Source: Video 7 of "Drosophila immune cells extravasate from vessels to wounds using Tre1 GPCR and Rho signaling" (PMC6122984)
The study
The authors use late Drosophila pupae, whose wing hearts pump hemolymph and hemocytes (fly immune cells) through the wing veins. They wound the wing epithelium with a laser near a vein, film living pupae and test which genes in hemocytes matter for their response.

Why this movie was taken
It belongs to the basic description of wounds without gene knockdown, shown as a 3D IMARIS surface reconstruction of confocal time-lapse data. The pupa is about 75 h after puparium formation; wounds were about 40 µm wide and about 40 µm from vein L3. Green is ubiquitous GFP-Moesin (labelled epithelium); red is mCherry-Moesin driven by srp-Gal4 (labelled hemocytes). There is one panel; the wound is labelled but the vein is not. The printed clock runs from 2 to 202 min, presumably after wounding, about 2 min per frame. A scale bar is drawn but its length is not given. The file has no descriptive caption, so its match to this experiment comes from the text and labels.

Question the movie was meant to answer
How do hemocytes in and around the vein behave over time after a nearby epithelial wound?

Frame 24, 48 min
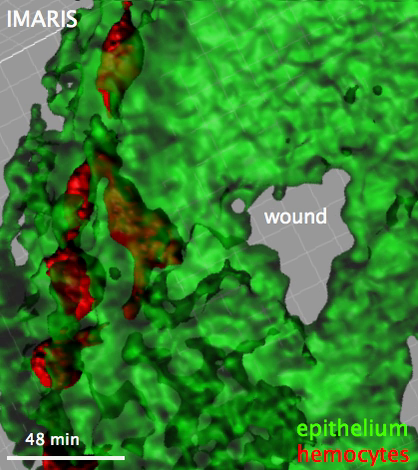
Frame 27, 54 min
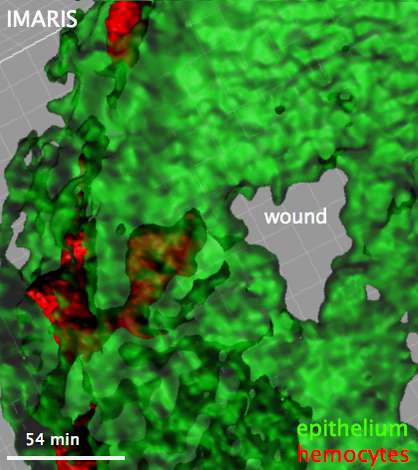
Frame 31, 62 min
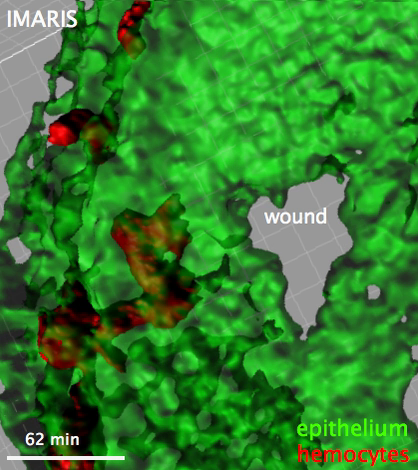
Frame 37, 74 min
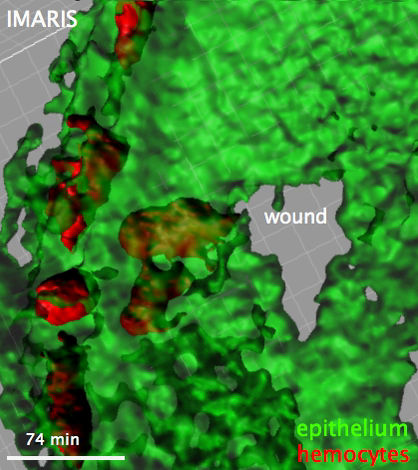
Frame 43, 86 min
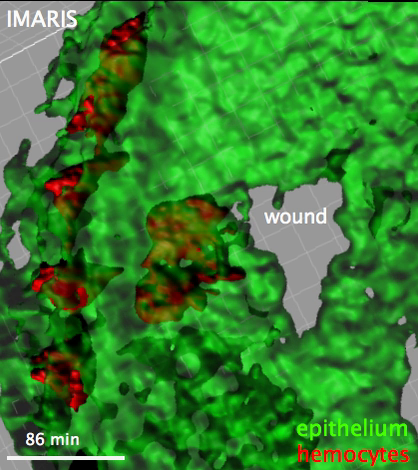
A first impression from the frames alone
Hemocytes squeeze singly out of a living insect vein toward a wound, like vertebrate diapedesis. Seen: no hemocyte lies outside the vein for about 34 min. One then pushes out a forked front, keeps a narrow neck to the file (46-48 min) and frees its rear (50 min). A third thickens a thin bridge from 90 min and clears the vein by 104 min. All clear exits are on the wound side. Established: vertebrate leukocytes cross vessel walls front first and release the rear last. Inference: pupal wing hemocytes make an equivalent active crossing, so the vein may serve as a genetic model of extravasation. The wall is unmarked, so the crossing itself is inferred.

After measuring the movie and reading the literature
Fly blood cells leave wing vein toward wound
In three of three films of wounded normal fly wings, blood cells left the file in a vein front first and freed their tails last, which is real but is exactly what the source paper set out to show and did show.

The first reader saw blood cells leave a file in a presumed wing vein toward a wound and likened this to vertebrate diapedesis. The observation holds. The interpretation holds too, but mainly through the paper's other data: this movie cannot show the vein wall, and it has no matched unwounded control.

Almost no red surface lies on the wound side of the file until 34 min (0-118 px); it then reaches about 3000 px at 50 min while the file side shrinks. Three exits follow. The first sends out a forked front at 38-40 min, tapers at 46-48 min and is free at 50 min. The second, about 52-66 min, touches the first and is less sure. The third begins as a thin bridge near 90 min and leaves the file by 104-106 min. The picture drifts 10-17 px away from the wound side, which opposes the exits. Tissue lies almost only on the wound side, so direction proves nothing.

Two other films of wounded normal wings show the same order. In Video 6, in raw fluorescence, a tail remains in the vein at 66 min and is free at about 74-76 min. In the Video 8 control the front is out at 16 min and the body free at 26 min. That makes 3 of 3 films and 4 of 4 clear exits front first, tail last, all from published examples. Hemocytes with reduced inflated integrin show none to 196 min, and Tre1-reduced cells hold their tails. Two unwounded films show none, over only 49 and 25 min.

The paper supplies the missing tests. Exits occur in 65% of wounded videos against 6.7% of unwounded ones. Sections from two pupae show a hemocyte crossing the wall. Some results limit the claim: a third of wounded videos have no exit, 31% of control attempts succeed, and integrin-reduced cells still exit in 6.7-13.3% of videos with no significant change in exit duration. Dextran has leaked toward the wound by 30 min, so an opened wall may help the cells. The attractant is unknown.

Fig. 2C is this very movie, labelled with probing, exit and return. A later study already uses the vein as a genetic model and finds GPR84-dependent tail release in mice; mouse neutrophils also release the tail last. The finding is real, already explained and not new.

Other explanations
(1) Cells stay in the lumen or a side channel, about 1-2%. For: wall unlabelled in V7. Against: sections in two other pupae show hemocytes between the intervein epithelia (Fig. 3E, L).
(2) Passive escape through an opening made by the wound, about 3% as the sole cause; as a helper it is not excluded. For: dextran at the wound at 30 min. Against: protrusion leads and the tail is retracted in 4 of 4 clear exits; hemocyte-specific Tre1 or Rho changes hold the tails.
(3) Spontaneous exit unrelated to the wound, about 2%. For: 6.7% of unwounded videos have one exit, and mine are too short to exclude it. Against: 65% in wounded ones.
(4) Rendering or drift artefact, under 1%. Against: V6 shows it in raw fluorescence; drift runs the other way.

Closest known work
Nearest, PMC6122984 (opened): the source; same movie, same claim, same vertebrate parallel. Nothing is left as new.
PMC13694715 (opened in passages): same pupal vein model, Tre1 null flies and GPR84-deficient mice; Rho-dependent uropod detachment from the vessel wall. It already uses the vein as a genetic model.
PMC10431918 (opened in passages): mouse neutrophils elongate and release the uropod last, CD31 dependent; same order of steps, different animal and molecule.
PMC11856899 (opened in passages): butterfly pupal wing hemocytes move along veins to a puncture; no wall crossing in the passages read.
PMC6581778 (abstract only): lymphocyte F-actin rises at the leading edge in transendothelial migration.

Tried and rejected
Automatic attached/free labels: unstable, and wrong by eye at 50 min. 'Wound stays in place': wrong, drift measured and opposite to the exits. Wound-side direction as evidence of guidance: no room on the other side. V4 colour threshold: overlapped text and yellow, so judged by eye; a faint red body away from the left vein at top right from about 20 min is unidentified. V8 control after 32 min: frozen, not used. In V8 a second hemocyte at the wound enters from the lower frame edge at 14 min, so its origin is unknown and it is not counted. V9: a body near the wound at 132 min has unknown origin, and one looks briefly detached at 100 min, so 'no tre1-RNAi cell exits' is not claimed; the paper says 22% of attempts succeed.

